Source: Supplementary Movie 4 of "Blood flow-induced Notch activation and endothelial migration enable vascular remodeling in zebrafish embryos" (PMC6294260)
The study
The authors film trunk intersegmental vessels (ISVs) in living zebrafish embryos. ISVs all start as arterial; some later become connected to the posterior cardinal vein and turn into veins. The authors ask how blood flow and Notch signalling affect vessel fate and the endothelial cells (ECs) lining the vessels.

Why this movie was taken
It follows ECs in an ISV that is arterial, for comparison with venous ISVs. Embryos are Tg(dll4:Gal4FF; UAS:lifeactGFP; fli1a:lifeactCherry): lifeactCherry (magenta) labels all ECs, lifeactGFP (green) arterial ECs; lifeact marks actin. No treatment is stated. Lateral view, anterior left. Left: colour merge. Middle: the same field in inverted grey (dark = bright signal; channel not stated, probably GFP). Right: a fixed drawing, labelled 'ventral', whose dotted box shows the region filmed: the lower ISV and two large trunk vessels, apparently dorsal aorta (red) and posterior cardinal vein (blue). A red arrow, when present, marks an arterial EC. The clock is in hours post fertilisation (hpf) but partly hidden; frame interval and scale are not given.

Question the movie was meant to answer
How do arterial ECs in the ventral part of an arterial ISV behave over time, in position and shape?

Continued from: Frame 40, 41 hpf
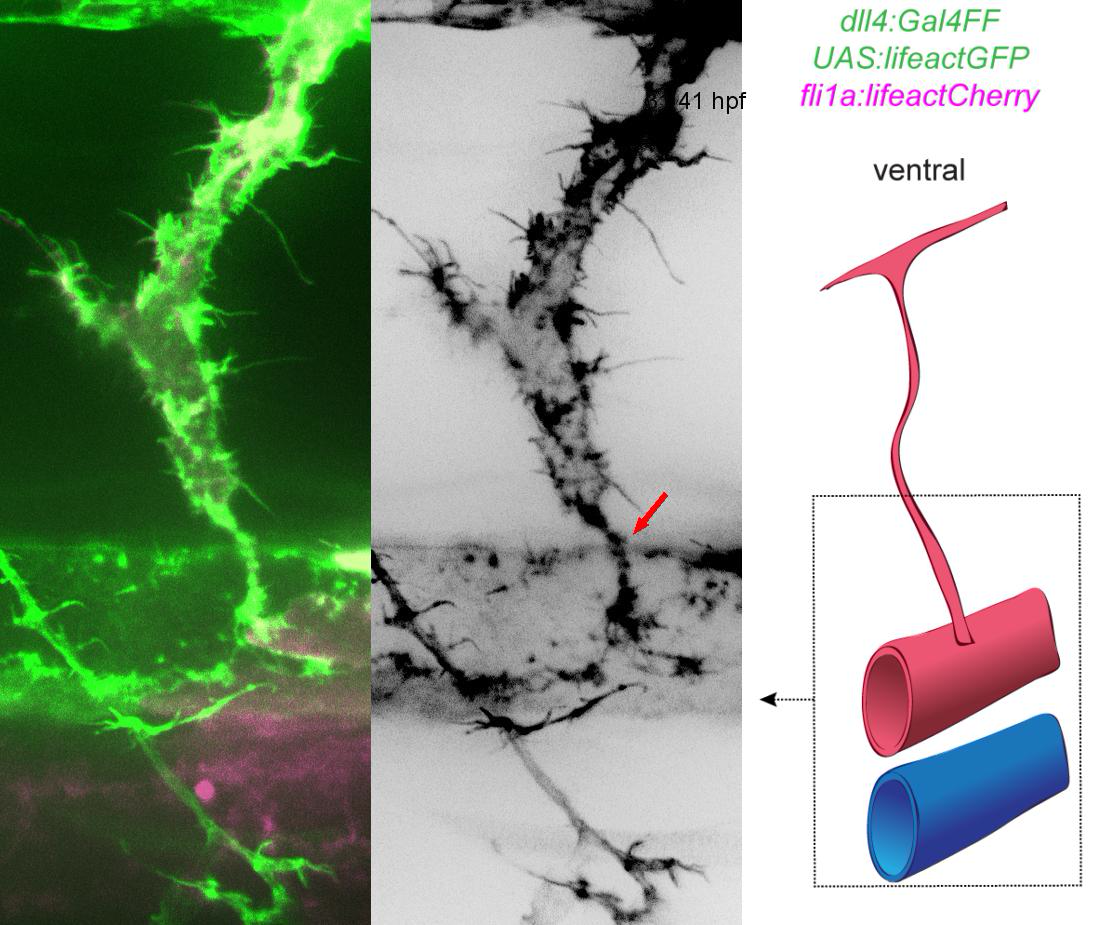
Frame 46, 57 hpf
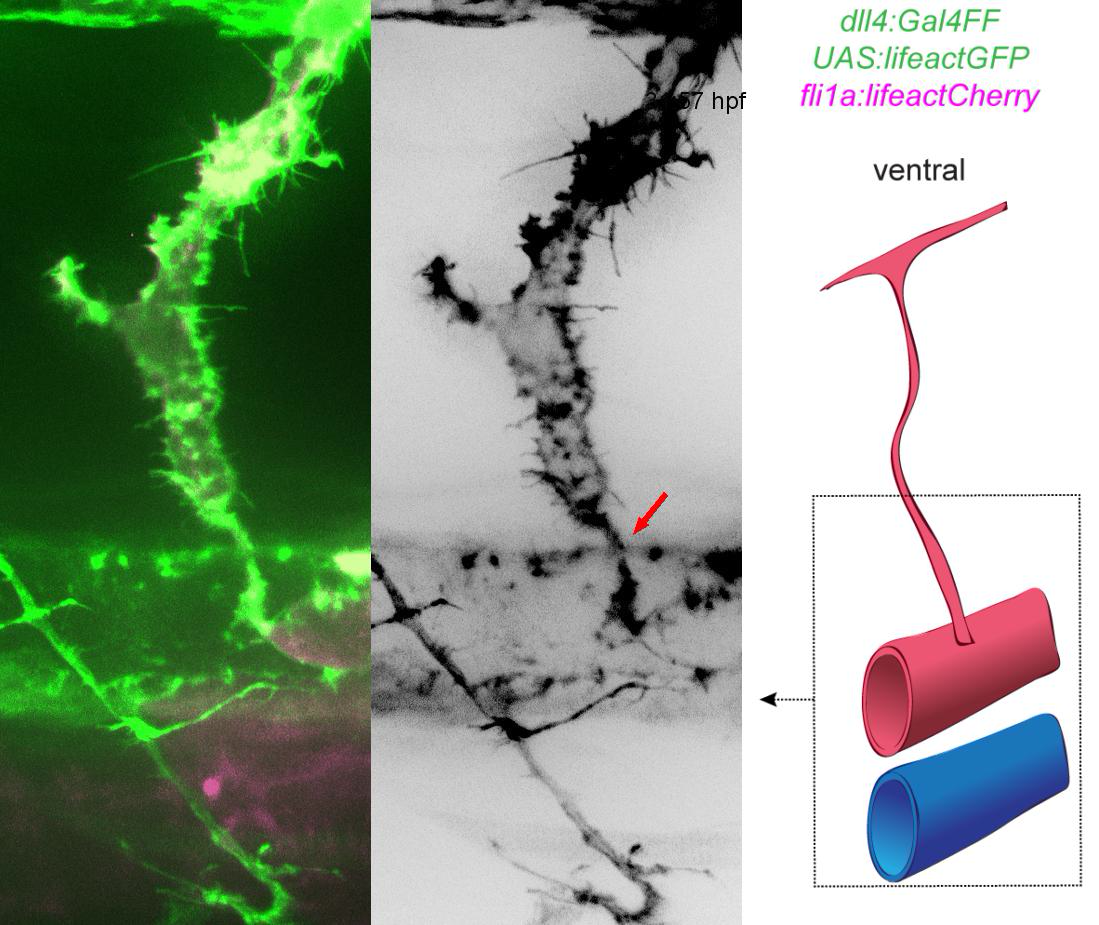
The marked arterial cell draws its foot into an elongated, tapered end while keeping its place on the aorta. Over about 16 minutes, the broad processes over the Cherry-rich patch retract, a short one returns posteriorly and is withdrawn again, and the beaded stalk fills into a more continuous actin-rich bridge. A fine actin line still runs from the foot's tip along the patch's lower edge to the actin spot there, so a thin link, or simply the border between two cells, remains. Actin is probably cycling between foot and stalk under tension, since neither end shows clear net movement. The strand along the ventral aortic wall thins and breaks into spots, so it gives no evidence of a stable new link with the foot.

Higher up, the anterior arm loses its long filopodia stepwise and contracts to an actin-rich knob on a GFP-poor neck. Mid-vessel filopodia become sparser overall, leaving mostly a short fringe. The upper ISV keeps about the same amount of filopodia, some renewed on both sides, while its actin-rich swelling enlarges and spreads ventrally along the vessel. A cell rounding up, shifting ventrally or overlapping a neighbour could explain the swelling; without a nuclear marker these cannot be told apart. Exploration therefore wanes at mid-vessel rather than moving dorsally.

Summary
An arterial ISV joins the dorsal aorta through endothelial cells that must hold this junction while the vessel remodels. The movie runs from about 30:00 to 31:57 hpf, with the partly hidden hours inferred. The marked arterial cell stayed between ISV base and aorta throughout but kept changing shape. Its broad foot at 30:00 lost about half its width by 30:31 and formed a slender strand by 30:46. A ventral process briefly joined it to actin on the lower edge of a Cherry-rich patch, a beaded chain at 31:02 that soon broke. By 31:26 it was a continuous stalk with a compact foot, and after spreading again around 31:41 it tapered by 31:57. Actin probably cycles between foot and stalk under tension, letting the cell test new contacts without giving up its anchorage.

Higher up, the endothelium kept exploring while the vessel body held its place. The lower anterior arm was absorbed by about 30:46. The upper one shrank to a knot (30:46), regrew (31:26) and contracted again (31:57). Late on, mid-vessel filopodia became sparser and an actin-rich swelling in the upper ISV enlarged and spread ventrally. Neither blood flow nor an open lumen could be resolved.

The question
The ventral arterial cell holds its position while its shape fluctuates. Its upper end stays at the ISV base, and its compact foot keeps ending about halfway from aortic roof to floor, apart from the ventral reach around 31:02 to about three-quarters of the way. The actin at the far end of that reach later slid posteriorly away from the foot, so it may not have belonged to the marked cell. I see no lasting dorsal migration. The cell does end more slender than at 30:00.

The movie answers this well for one cell over about two hours. Lifeact lacks nuclear or junctional detail, so small nuclear shifts or cell boundaries could be missed, and flow dependence or contrast with venous ISVs cannot be judged.

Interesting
The Cherry-rich, GFP-poor patch withdraws its tip posteriorly by about a fifth of the aorta's depth, mostly from about 30:46 to 31:15, while the arterial foot stays put. Aortic wall cells that express the markers unevenly are the likelier explanation: a companion movie with the same Cherry line shows an aorta made of brighter and dimmer areas with sharp borders, and a dimmer strip separates this patch from the vein for most of the movie. A vein-derived sprout entering from outside the field is not excluded. The patch's fading is shared by vein and ISV, so it is probably bleaching. Photoconverting venous cells and adding a junction marker would test its origin.

The junction narrows to a thin strand yet does not let go. In other work, most ISVs that stay arterial have several cells at their base, whereas most future veins hang on by a single cell and some pull away from the aorta on their own (PMC6737902). A junction marker would show how many cells form this strand, and a myosin reporter with laser cutting could test whether its cycles of beads and continuous actin (31:02, 31:26) reflect tension, which is still a guess.

The upper anterior arm retracts and regrows from nearly the same place, suggesting a lasting site of protrusive activity or local guidance. I am moderately sure of the recurrence, but not of its cause. Longer imaging, with ablation of the neighbouring, possibly neuronal process or VEGF receptor inhibition, could separate these possibilities.

